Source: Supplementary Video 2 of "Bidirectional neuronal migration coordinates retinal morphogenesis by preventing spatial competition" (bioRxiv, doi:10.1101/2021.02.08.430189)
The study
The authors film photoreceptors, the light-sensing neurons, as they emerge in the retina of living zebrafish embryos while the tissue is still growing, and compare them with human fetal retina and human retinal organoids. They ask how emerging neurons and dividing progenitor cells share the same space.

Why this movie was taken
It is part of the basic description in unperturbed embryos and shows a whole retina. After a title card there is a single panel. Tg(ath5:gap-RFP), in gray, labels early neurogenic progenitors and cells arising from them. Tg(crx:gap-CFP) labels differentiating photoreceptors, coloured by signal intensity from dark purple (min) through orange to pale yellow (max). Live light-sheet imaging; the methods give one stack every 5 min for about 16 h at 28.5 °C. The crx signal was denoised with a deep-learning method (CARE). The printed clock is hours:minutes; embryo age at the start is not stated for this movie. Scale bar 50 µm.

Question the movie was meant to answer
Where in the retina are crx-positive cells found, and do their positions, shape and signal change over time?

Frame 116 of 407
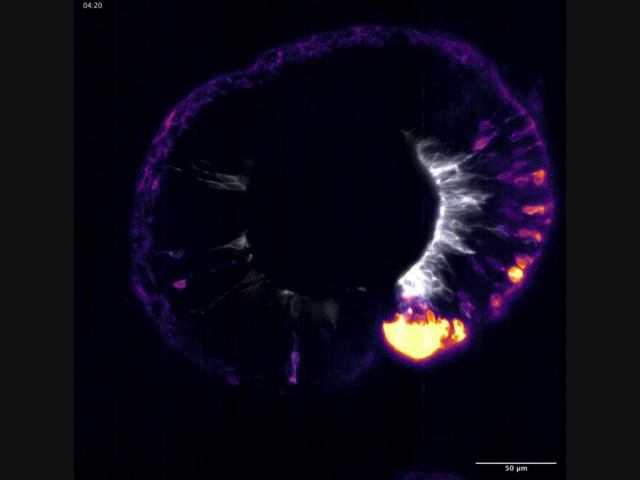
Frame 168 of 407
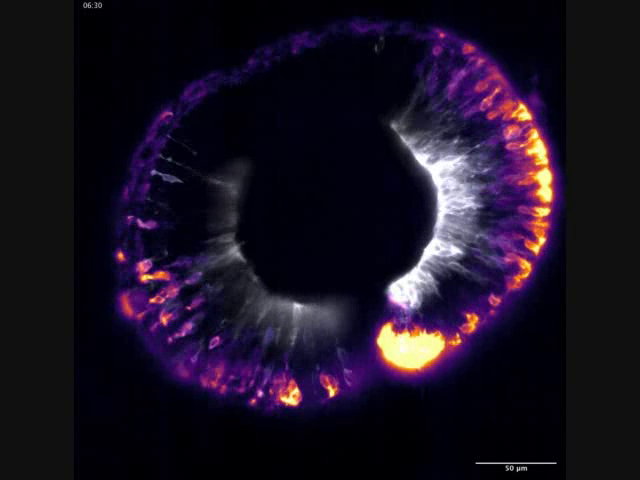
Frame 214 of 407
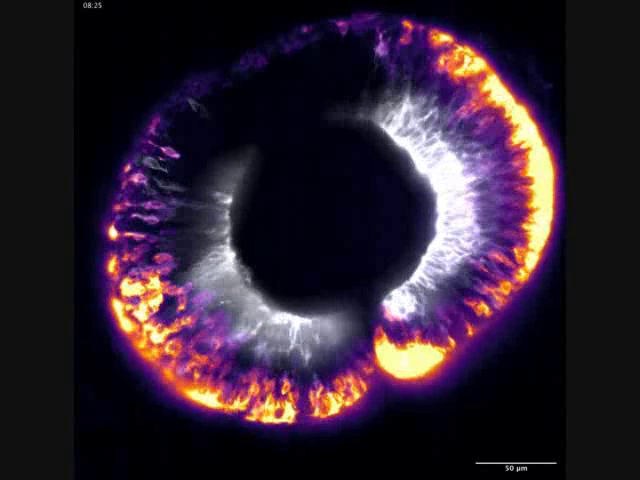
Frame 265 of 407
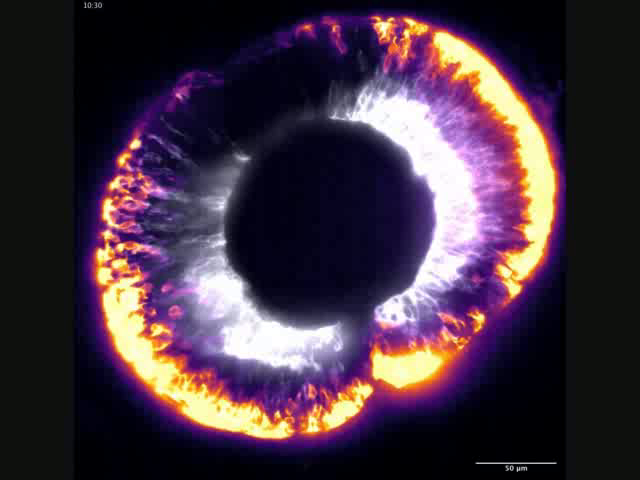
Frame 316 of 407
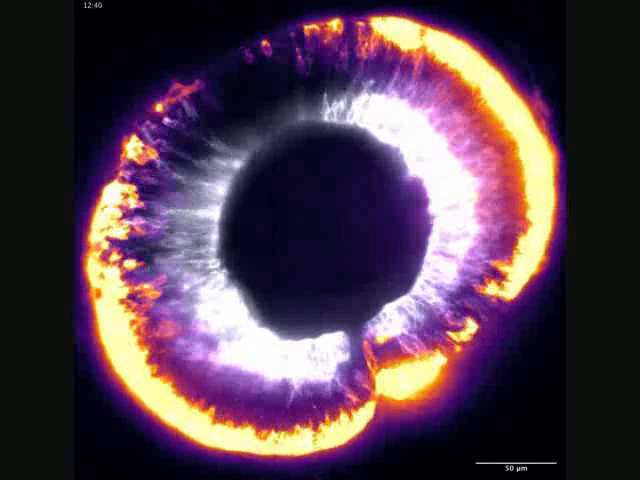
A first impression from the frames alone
Two crx tiers separated by a crx-poor zone before the photoreceptor band closes. Seen: from about 05:45-06:30 a smooth crescent of crx signal, elongated along the surface, brightens at the rim. A row of radially elongated crx cells brightens deeper, with a dim zone between the two. The zone is lost by about 09:35 as the band fills. The notes describe the deep group's delay but not an outer tier already in place. Inference: unlabelled cells, possibly apically dividing progenitors, may occupy the zone and hold the deep cells back, which bears directly on competition for space. Alternatives are apical photoreceptors from a neighbouring depth blurred into this plane, or labelled cells outside the neural retina. The crescent's smooth, unfocused outline makes these serious alternatives.

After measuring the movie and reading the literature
Apparent double photoreceptor layer, probably a tilted blurred view
For about two hours one small patch of one fish retina seems to hold two glowing layers with a dim gap between them; the gap is real in the picture, but the outer layer is a blurred crescent on the line of an older outer band, so a tilted or out-of-focus view is the likeliest, though unproven, explanation.

The decisive test, a perpendicular reslice or a look at neighbouring planes, cannot be run on a rendered single-plane movie. The one indirect test of my preferred explanation came out against it. What follows is therefore a ranking, not proof.

As photoreceptors appear along the left-lower arc of this retina, the movie shows what the first reader described: a bright crescent at the rim, a dim zone, and a row of radially elongated crx-positive cells deeper in. It is one event, covering 2 of 36 ten-degree sectors of one retina. The peaks are about 21 µm apart at 06:30 and 16 µm around 07:10. The trough is deepest, about 40% of the weaker peak, near 06:45-07:00, and fills by about 08:10-08:40, earlier than stated.

The crescent does not arise in an empty place. A faint crx band surrounds most of the retina before photoreceptors come, and here it already has an outer and an inner line at 03:20. The outer line moves outward with growth and becomes the crescent; the dim zone lies between the lines. The band lies outside the photoreceptor's apical end in Video 1 and Fig. 1A, so it is probably pigment epithelium, but no opened paper confirms that this reporter labels it.

The crescent is blurred: at matched brightness its gradients are about two thirds of those in the deep cells. It brightens with photoreceptor timing while the neighbouring band stays faint. Apical photoreceptor light from another depth, laid over a tilted surface, fits this best (about 45%). Against it, the band is no thicker here than in many sectors without a gap, and an ath5-positive streak reaches almost to the outer line, so the zone may lie within neural retina. Ordinary endfeet above somata, repeatedly shown in the paper, is the main rival (about 30%).

Whether unlabelled dividing cells fill the zone and hold deep cells back cannot be told. Round ath5-positive cells occur under the rim in a neighbouring sector, and the paper shows apical mitoses beside sub-apical photoreceptors. None is resolved inside this zone, which is two to three round cells thick, but unlabelled progenitors would be invisible. Missing ath5 in the crescent proves nothing, since ordinary rim photoreceptors look the same.

No detached tier was seen in Videos S1, S5 or S7, of which only S5 is a fair comparison. The paper prints this sector without comment. What remains unreported is only the appearance itself.

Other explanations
1. Ordinary in-plane anatomy, about 30%: crx-rich apical endfeet, thin processes, somata below. FOR: Fig. 1B, Fig. 3E, Fig. 4A, Fig. 5E/H, Ext. Data Figs 1A and 6, S5 control; the ath5+ streak at the outer line. AGAINST: smooth tangential 19 µm crescent; few processes resolved across the zone; only 2 of 36 sectors show it. 
2. Separate early apical tier with unlabelled, perhaps dividing, cells holding deep cells back, about 10%. FOR: crx-low round ath5+ cells under the rim in the neighbouring upper-left sector (at least two at f220, one at f295, two at f301, by eye); band width does not explain the gap. AGAINST: 0 rounded cells resolved inside the zone at f168-191; zone 16-21 µm against about 7-8 µm for a round cell (by eye). Tests needed: all-cell or nuclear label, pH3, and removal of the obstruction; none can be run, and ath5-negative progenitors are invisible here. 
3. Labelled pigment epithelium or extraretinal cell brightening by itself, about 13%. FOR: on the band's outer line; gray 2.4 in the crescent against 18 in deep cells at f168. AGAINST: photoreceptor-like rise; accepted right-rim photoreceptors also read 2-4, so ath5 is not diagnostic, and at f174-185 the crescent reads 7-10. 
4. Denoising, compression or splice artefact, about 2%: lasts dozens of frames and appears in Fig. 1C, although those are the same restored data.

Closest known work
Nearest opened: the source preprint 10.1101/2021.02.08.430189, same movie; it reports sub-apical photoreceptors, their apical return and apical mitoses. Left over: only the transient two-tier appearance in one patch. PMC8356022, passages opened: mouse rod nuclei return apically, and it cites zebrafish photoreceptors lying basal to their layer; no two tiers. PMC8530511, passages opened: zebrafish pigment epithelium covers the apical surface and is squamous by 30 hpf; no crx photoreceptors. PMC3489725, opened for crx, no match, so the crx band's identity as pigment epithelium has no support in print here. PMC7538155, abstract only: nuclear crowding from apical divisions. Searches did not return the published version of the source.

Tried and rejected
Withdrawn: that the outer band is unusually broad here and thin in the right sector; per-ray widths do not support it. The earlier 24 px figure came from averaging over angles and was inflated. Rejected: ath5 absence as proof against photoreceptors. Inconclusive: round ath5+ cells as markers of the apical surface, one near the inner line, another signal near the outer line. Bottom arc: smooth bright rim, no detached second row. Brightness after f208 not interpreted. A check was a mistyped paper id.

